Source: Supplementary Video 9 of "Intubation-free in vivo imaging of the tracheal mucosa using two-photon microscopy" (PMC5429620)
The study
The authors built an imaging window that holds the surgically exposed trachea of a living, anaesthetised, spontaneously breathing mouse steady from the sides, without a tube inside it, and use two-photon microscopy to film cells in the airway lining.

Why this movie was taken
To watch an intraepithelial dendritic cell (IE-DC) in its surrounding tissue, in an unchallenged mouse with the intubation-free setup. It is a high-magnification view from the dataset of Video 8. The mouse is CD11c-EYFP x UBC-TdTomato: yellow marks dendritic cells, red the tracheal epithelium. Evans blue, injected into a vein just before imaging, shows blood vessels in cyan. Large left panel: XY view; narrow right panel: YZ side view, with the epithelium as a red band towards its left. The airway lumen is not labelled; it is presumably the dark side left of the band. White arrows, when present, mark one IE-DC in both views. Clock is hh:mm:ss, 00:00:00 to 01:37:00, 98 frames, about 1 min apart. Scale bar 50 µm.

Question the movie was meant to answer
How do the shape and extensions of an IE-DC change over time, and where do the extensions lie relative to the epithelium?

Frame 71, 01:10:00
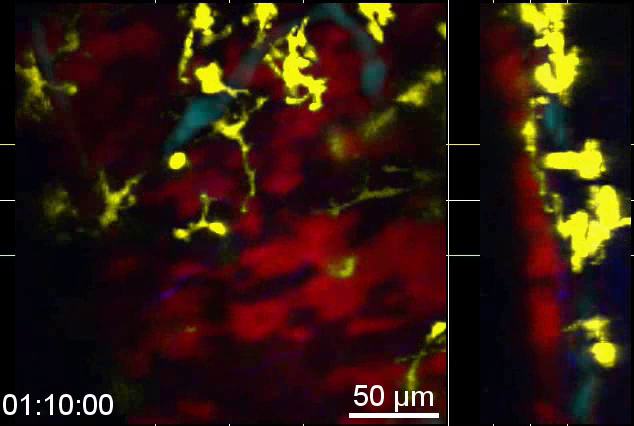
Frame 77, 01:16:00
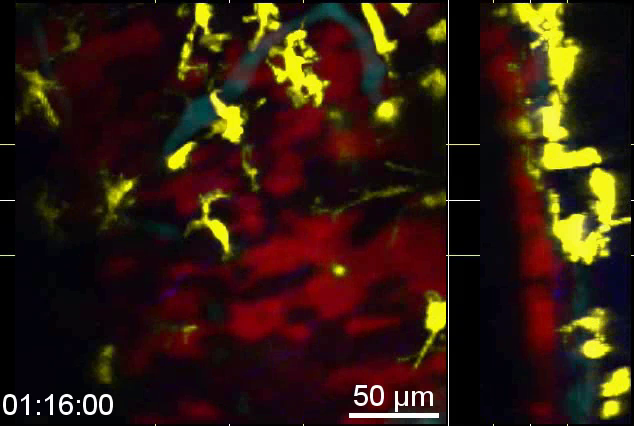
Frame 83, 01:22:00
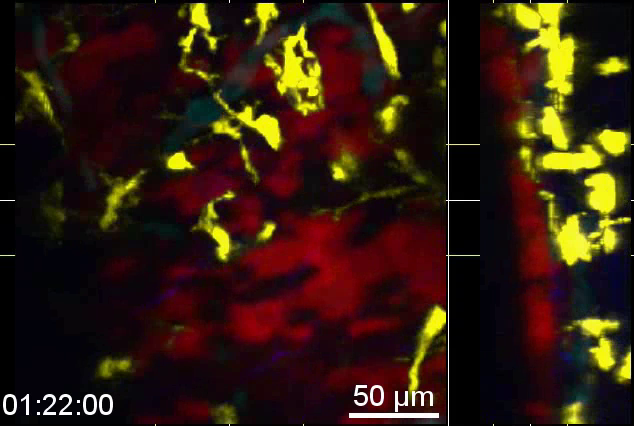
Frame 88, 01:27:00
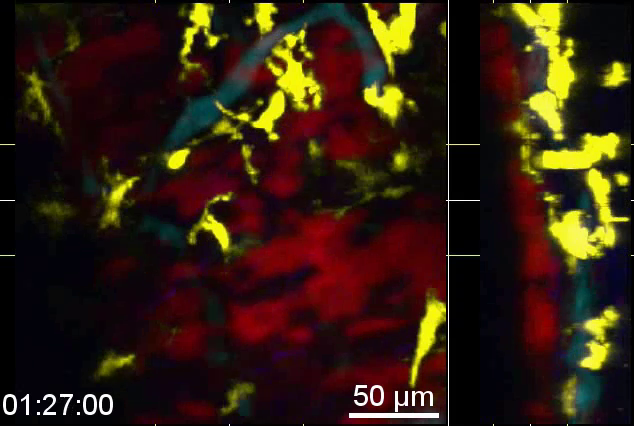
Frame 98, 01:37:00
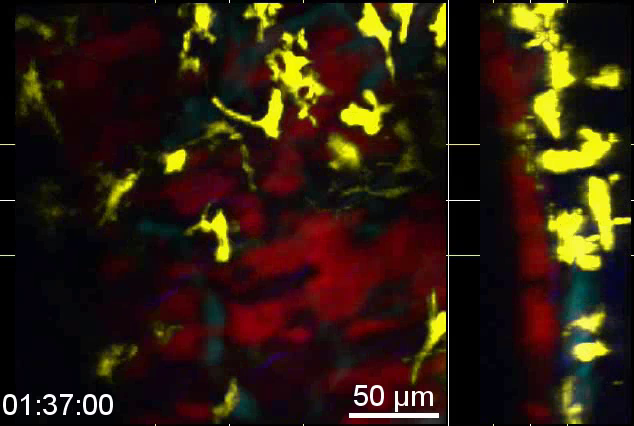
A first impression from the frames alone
Faint EYFP streaks lie well inside the epithelial band, not only at its deep margin. Seen: from about 01:12 a dim EYFP streak or line appears within the TdTomato band. It is clearest near 01:14-01:20, clearly shallower than the hub and the crawling cells, with dim traces until about 01:28-01:31. The notes say extensions stay at the deep margin, so this is the best candidate in the movie for a process reaching mid-epithelium. Inference: it may belong to another intraepithelial cell within the summed side-view slab. A tilted or curved epithelium, axial blur or EYFP/TdTomato bleed-through could produce the same look. It does not show entry into the lumen.

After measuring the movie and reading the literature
Real streak, but its tissue layer stays undecided
A faint yellow cell arm really does appear inside the red airway-lining band, but it lies about as far below the airway surface as the marked immune cell's other arms, and this summed side view cannot show whether it truly enters the middle of the lining.

The test that would settle this, thin YZ sections at the streak's own x, cannot be run on the published display. My first explanation, that a vessel-associated red layer makes the streak look central, was tested and only partly survived. The conclusion is therefore narrower than a simple artefact.

What is seen is one real EYFP process in one movie. It appears around frames 70-73, is strongest to frame 82 and is no longer resolved by frame 90. Its depth peak is found in 31 of 32 row-frame checks over frames 73-88. Equally bright red epithelium elsewhere has almost no green, so it is not leaked TdTomato. The tip advances about 17 µm along the tissue and then fades, as a probing dendrite would.

Depth has two readings. Measured from the local airway-side edge, the streak lies 14.0-14.1 µm deep (medians), while the marked cell's processes lie 11.9 and 13.5 µm deep in the same frames. It is no shallower than the first of these in 31 of 31 frame pairs, but shallower than the second in 11 of 31. By this measure it is an ordinary extension, and nothing shows it approaching the airway: beads on the surface in Video 10 mostly register within about 2 px of the red edge, and the streak is about 25 px below it.

Measured as a fraction of the displayed red band, however, it is near the middle, because that band is 22-31 µm thick at these rows and 10-17 µm elsewhere. At rows 40-70 the thickness comes from two red lobes, with the streak in the deep part of the first. At rows 76-96 the lobes merge. The second lobe does not follow Evans blue over time and slopes away from the vessel, so it may be another part of the epithelium. Slab summation is the likeliest cause of the thickening but is untested. Extrapolating the airway-side edge from other rows was unstable and could place the streak only 8-11 µm deep.

The owner is also untested. A faint dotted line links the marked cell to the matching rows, but the row-matched correlation is weak.

The source paper already concludes that extensions are lateral and do not penetrate the epithelium. Its Fig. 3a at 30 min already shows a process of this cell overlapping the deep half of the red band. Bose et al. found no luminal projections among hundreds of tracheal DCs. What remains new is one process overlapping mid-band for about 15 minutes, with no independent recording to test it.

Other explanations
1. Process truly in mid-epithelium: about 20%. For: mid-band at rows 76-96, basal part of the first lobe at rows 58-74. Against: same depth as other processes; never near the luminal edge.
2. Streak lies over a deeper patch of epithelium (other x in the slab), hence apical to it: about 7%. For: the second lobe does not behave as vessel. Against: Video 8's XZ red layer varies only about 2-8 µm over most of the slab, though in neighbouring rows.
3. Axial blur or compression of another cell: about 5%. Against: separate peak in 31 of 32 row-frame checks.
4. TdTomato bleed-through: under 1%.
5. Another intraepithelial DC as owner: about 40%, compatible with any depth reading.

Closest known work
Nearest: PMC4366375, Bose 2015 (opened, passages): mouse tracheal CD11c-EYFP DCs extend and retract dendrites over minutes, laterally, beneath the epithelium; none of hundreds projected into the lumen, in control or allergen conditions. Same: lateral probing, no luminal entry. Differs: trachea preparation, many cells.
PMC5429620 (opened): source; same conclusion for this cell; no mention of this streak.
PMC7053491 (opened, passages): airway IE-DCs considered unlikely to project to the lumen; differs in fungal inflammation.
PMC3458805 (abstract only): DC motility in lung slices.
Left as new: only that one process overlaps the middle of a summed red band for about 15 minutes; no new biology shown.

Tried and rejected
Vessel-lobe explanation: not upheld for rows 76-96, and no temporal link to Evans blue; withdrawn as the main cause.
Luminal edge predicted from other rows: unstable. Linear fit gives edges 4-11 px deeper than measured (streak depth then about 8-11 µm); quadratic gives edges from 5 px deeper to 15 px shallower. Neither settles depth.
Subtracting EYFP digs a hole in red at the streak, so the dip during frames 76-82 is partly produced by subtraction; streak-free frames were used instead. A check stopped on an indexing error before its later parts, rerun in a check. Edge finder failed at rows 120-140. The panel starts at column 480 with red already 26 there, so the upper luminal edge is near the stack border.
Whole-field correlation gave r up to 0.89 at impossible places, discarded.
Positive control: late Video 10 beads mostly lie within about 2 px of the luminal edge, some rows 22-25 px outside.

